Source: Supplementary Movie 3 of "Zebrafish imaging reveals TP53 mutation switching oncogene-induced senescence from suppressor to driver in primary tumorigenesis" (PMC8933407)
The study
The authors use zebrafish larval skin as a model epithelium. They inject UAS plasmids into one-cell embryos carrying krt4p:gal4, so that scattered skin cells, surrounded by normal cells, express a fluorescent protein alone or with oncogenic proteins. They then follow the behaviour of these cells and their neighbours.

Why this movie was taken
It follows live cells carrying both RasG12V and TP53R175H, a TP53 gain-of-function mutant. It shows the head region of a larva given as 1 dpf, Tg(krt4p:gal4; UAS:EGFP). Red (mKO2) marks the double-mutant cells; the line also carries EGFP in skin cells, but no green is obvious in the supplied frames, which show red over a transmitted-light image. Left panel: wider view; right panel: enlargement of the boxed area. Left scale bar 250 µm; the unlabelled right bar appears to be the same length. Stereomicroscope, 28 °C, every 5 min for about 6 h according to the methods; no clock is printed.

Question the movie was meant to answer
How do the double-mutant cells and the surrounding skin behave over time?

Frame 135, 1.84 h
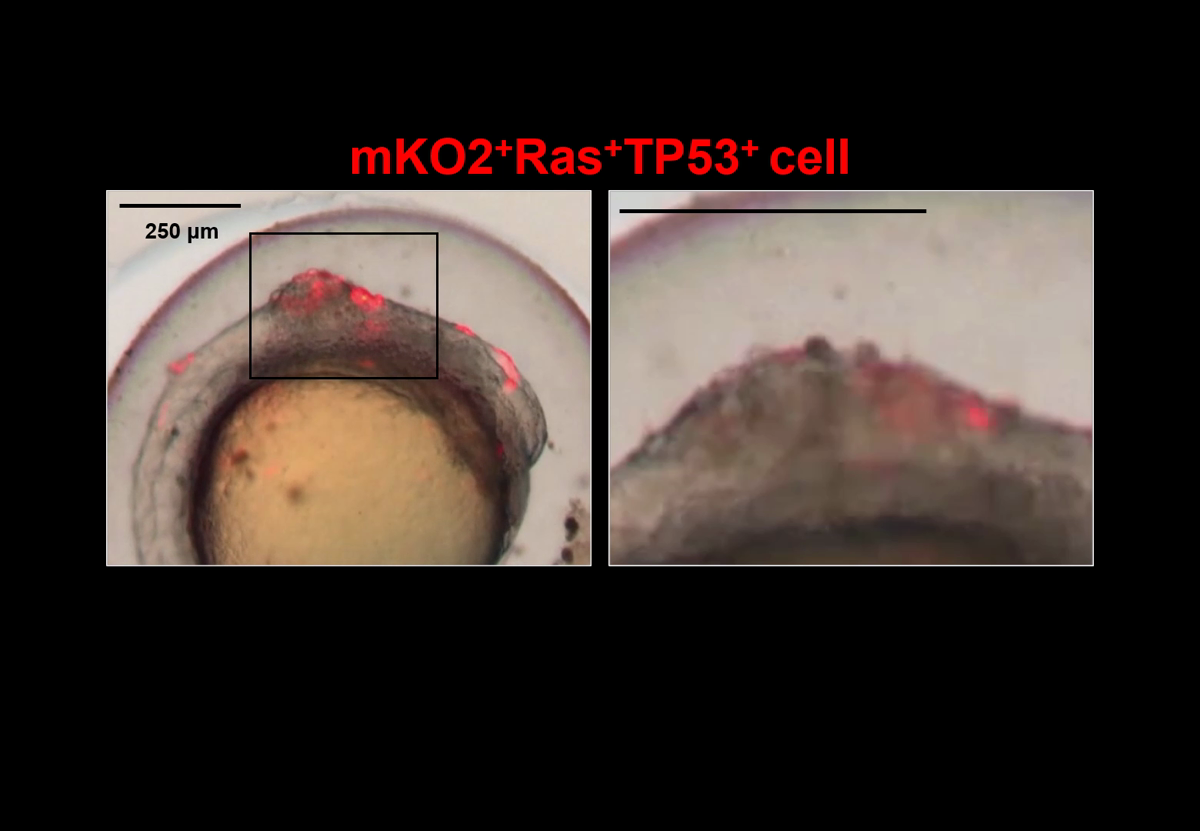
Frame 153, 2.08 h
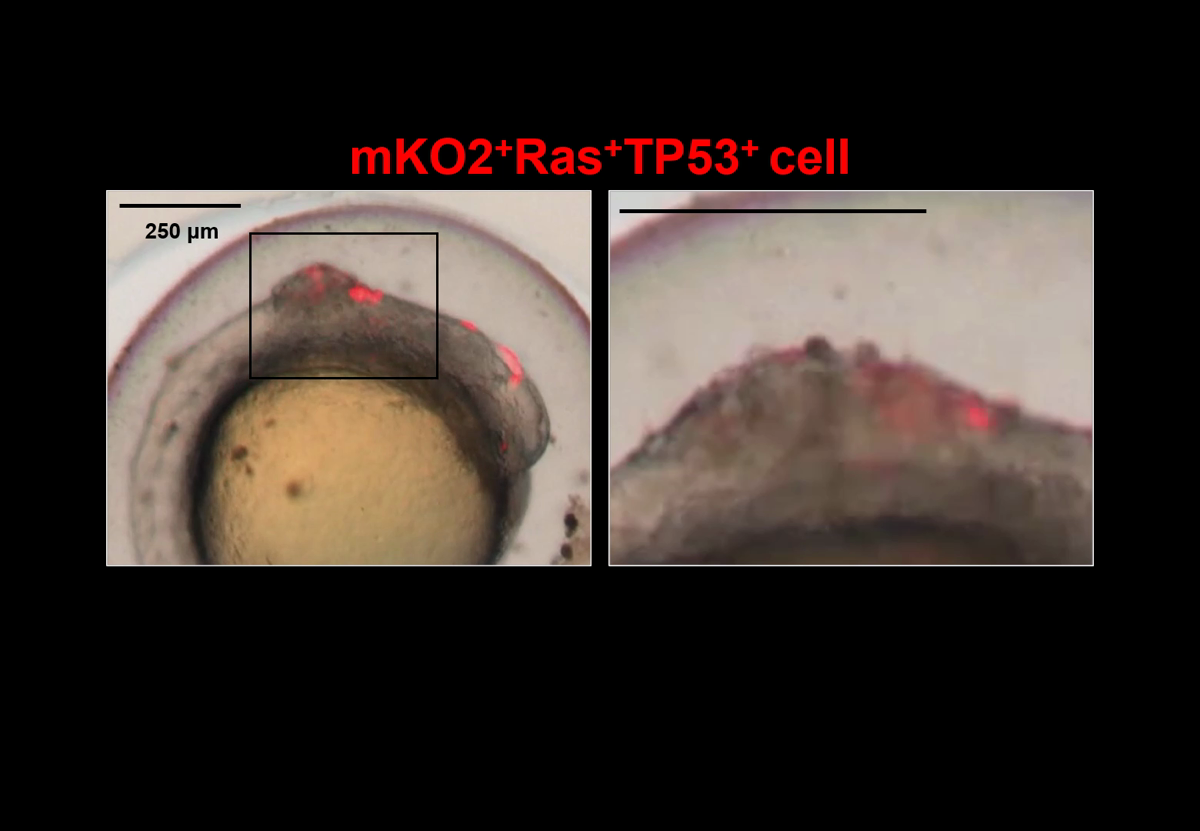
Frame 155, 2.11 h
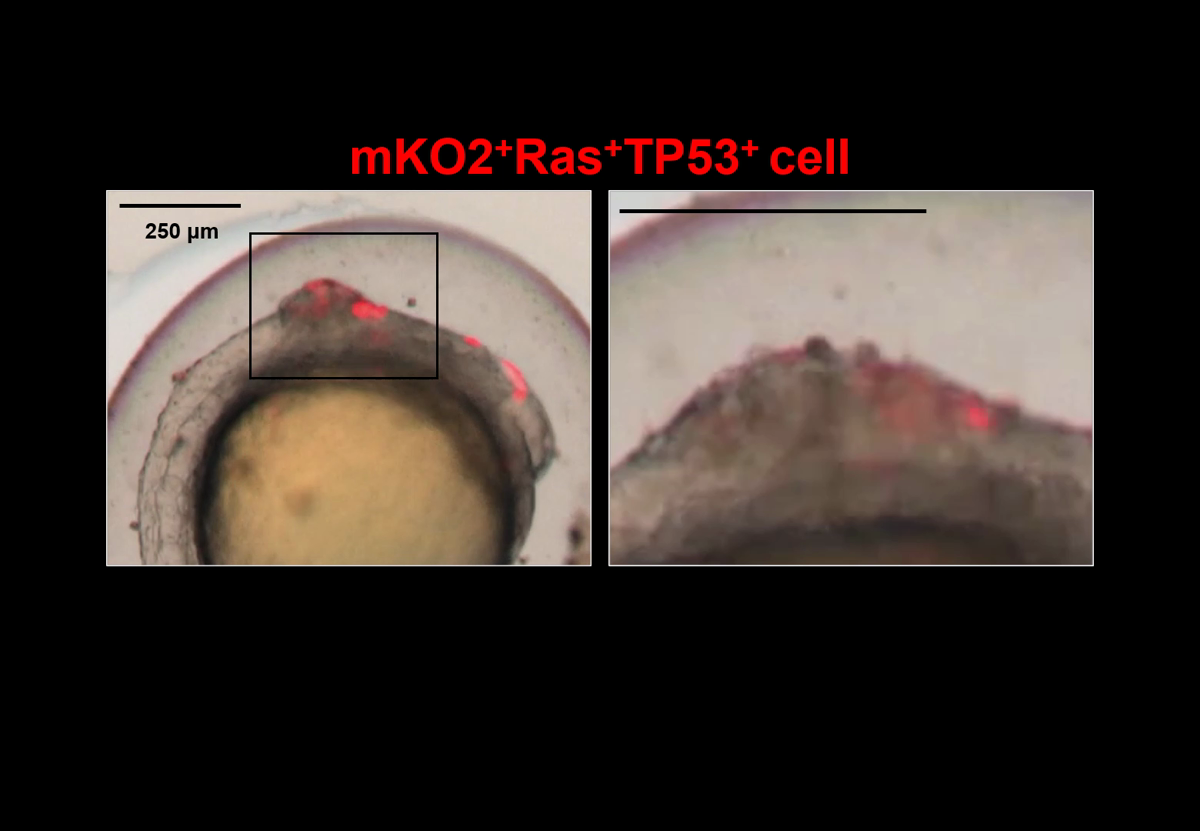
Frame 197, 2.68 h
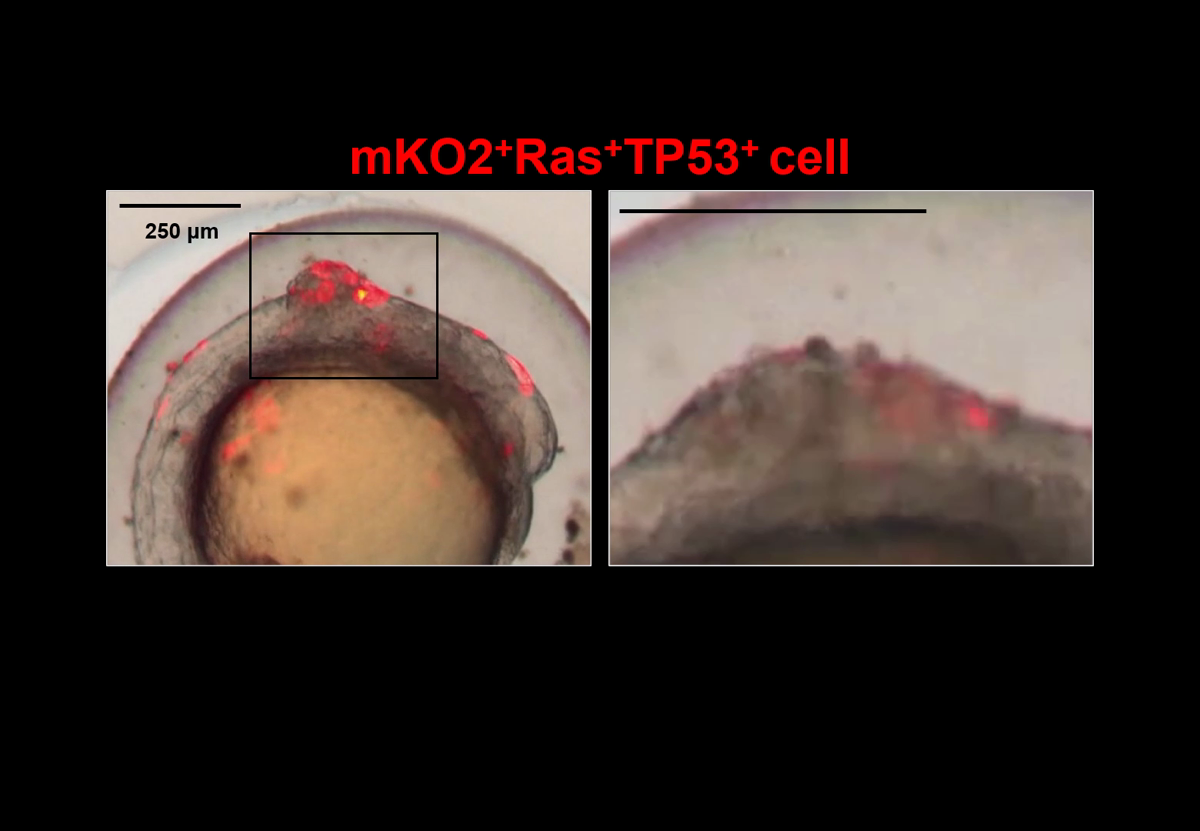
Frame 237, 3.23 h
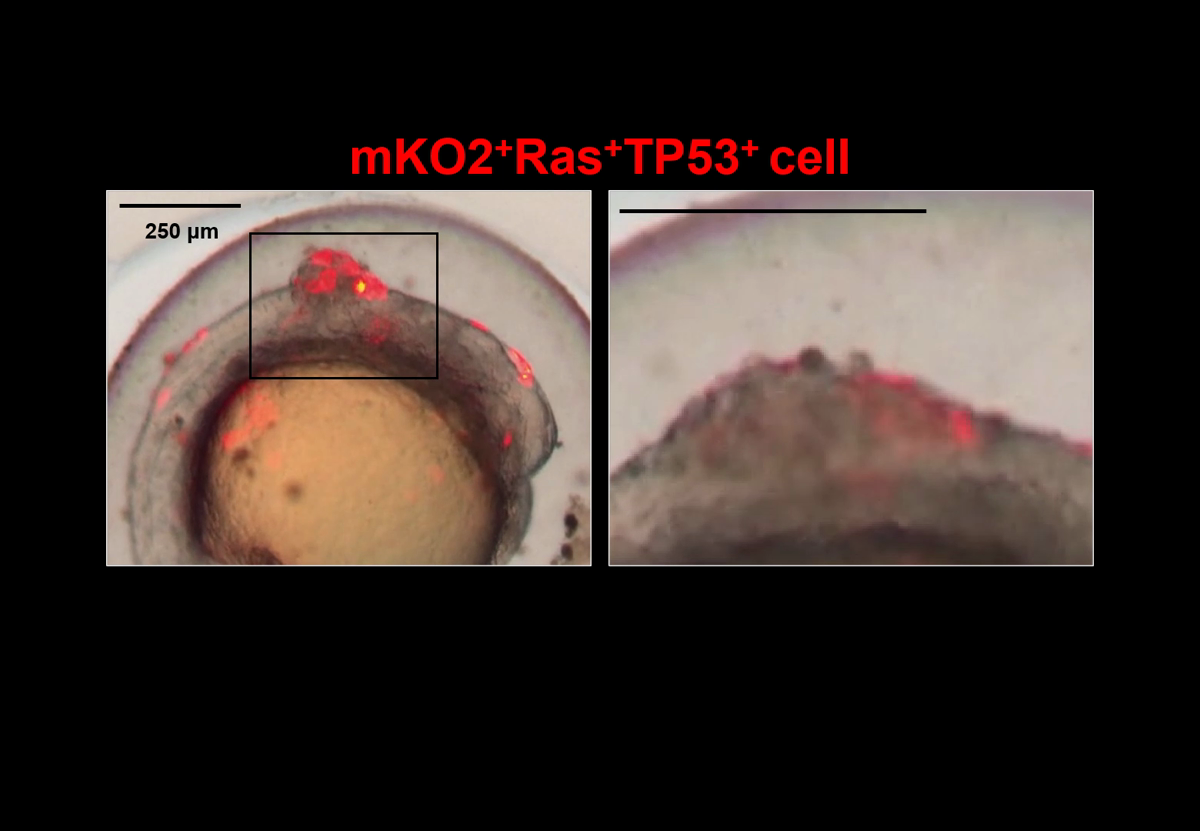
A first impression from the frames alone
Cells without visible mKO2 sit inside the mutant mound and keep a stable place. Frames show: grey, cell-sized areas stay between mKO2-positive lobes, and the outer shoulder stays grey even in the highest-signal frames, so low sensitivity alone does not explain them. Established: oncogenic cells can signal to neighbours through inflammatory or senescence-associated secretion. Inference: normal neighbours may be drawn into the mass or induced to pile up, making the abnormal growth only partly cell-autonomous. Weakly expressing mutants, cells that lost the plasmid, or unlabelled tissue under a marked surface layer are alternatives. Presence fairly secure; identity not.

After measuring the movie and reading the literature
Unmarked patches inside a mutant skin mound
The lump that grows on this zebrafish embryo's head has at least one region without the red mutant-cell marker, and the source paper already reports, citing this movie, that such lumps also contain skin cells lacking the mutations.

First, what cannot be tested: this movie has no visible green channel, membrane label or optical section, so it cannot say whether a grey patch is a normal cell, a weak mutant or tissue beneath. It shows one mound in one larva.

The question is whether the lump raised by RasG12V-TP53R175H cells is made only of marked cells. I followed the mound through the 25 distinct late images (frames 392-439) and read the red excess at three grey sites. The outer shoulder stayed within 10 units of body tissue in 25 of 25 images, while the two left lobes never came within 15. The pocket between those lobes met the 10-unit limit in only 3 of 25, and 15 units in 22 of 25: dim, not empty. The gap between left and right lobes failed, 2 of 25. So one of the three sites is cleanly unmarked, which narrows the reader's claim. Since lobe and shoulder differ in the same image, low sensitivity alone does not explain the shoulder.

Stability is shown only for that stretch, about 1.3 h if one pass lasts 6 h. Earlier, tracking is poorer and the shoulder window is often above background. Brightness also steps with the body background between frames 392 and 394, and dips at 406, so exposure or focus varies. The wide view and replay are one recording shown twice.

The likeliest reading, about 70%, is a mixed mass with normal skin neighbours, with haze or weak label in the central gap. The paper supports mixed masses in other larvae: EdU-positive unmarked nuclei inside a mass, unmarked E-cadherin-positive cells among mutants, unmarked cells with damage and senescence signals, and grey regions in head masses made with two other TP53 mutants. Lowering il1b, ROS or endogenous tp53 reduces mass frequency. That is the paper's evidence for non-autonomous growth; the movie tests no cause, and migration into the mass is not shown. RasG12V-only movies show single cells protruding or leaving; no other movie contains a double-mutant mound.

The observation is not new. The paper states, citing this movie, that the masses include skin cells lacking the double mutations. The same principle is known in mouse pituitary and in fly tissue, where arrested low-Ras, Lkb1-mutant cells drive growth of wild-type neighbours. What is left is a small measurement that supports one grey site out of three.

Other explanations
1. Unlabelled deeper tissue or fluid spaces under a marked surface, seen in projection. FOR: widefield image; H&E shows loose round cells with gaps (Fig 3c); Supp Fig 8a shows a marked rim around sparse unmarked nuclei. AGAINST: the shoulder is a raised outline outside the red lobes. About 17% as main cause.
2. Weakly expressing mutant cells or haze from lobes. FOR: central gap 23 of 25 and pocket 22 of 25 images more than 10 above body. AGAINST for the shoulder: 25 of 25 within 10. About 10% as the main cause overall, but likely for the central gap.
3. Oncogene-carrying cells without visible mKO2. FOR: mosaic injection; 6.2% of Ras+ cells lacked TP53R175H in a co-expression test (Supp Fig 6a), which is only an analogy. AGAINST: 93.8% co-expression; no direct test here. About 2%.
4. Display or sensitivity artefact alone. FOR: brightness steps at 392-394 and 406. AGAINST: lobe and shoulder differ within each image. About 1%.

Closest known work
PMC8933407 (source, opened): same movie, same observation, same mechanism; what is left is only the tracked red reading at three sites in one mound. PMC5703905 (opened, passages): senescent beta-catenin-mutant clusters with SASP in mouse pituitary, tumours mostly not from the mutant lineage; same principle, different tissue, oncogene and timescale. PMC7846793 (opened, passages): Drosophila low Ras with Lkb1 loss arrests in G1 and drives proliferation of surrounding wild-type tissue; same principle, different system, no senescence propagation claimed in the passages read.

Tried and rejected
Whole-frame phase correlation probably locked onto static scale bar or chorion: pocket 27-81 and upper lobe apparently switching on late; replaced by texture tracking. My first sampling missed the dim frame 406; the full set includes it. Tracking before frame 392: match 0.80-0.93, not used for stability. Wide view as an independent repeat: rejected. Movies 4-5 as tests: field too small.

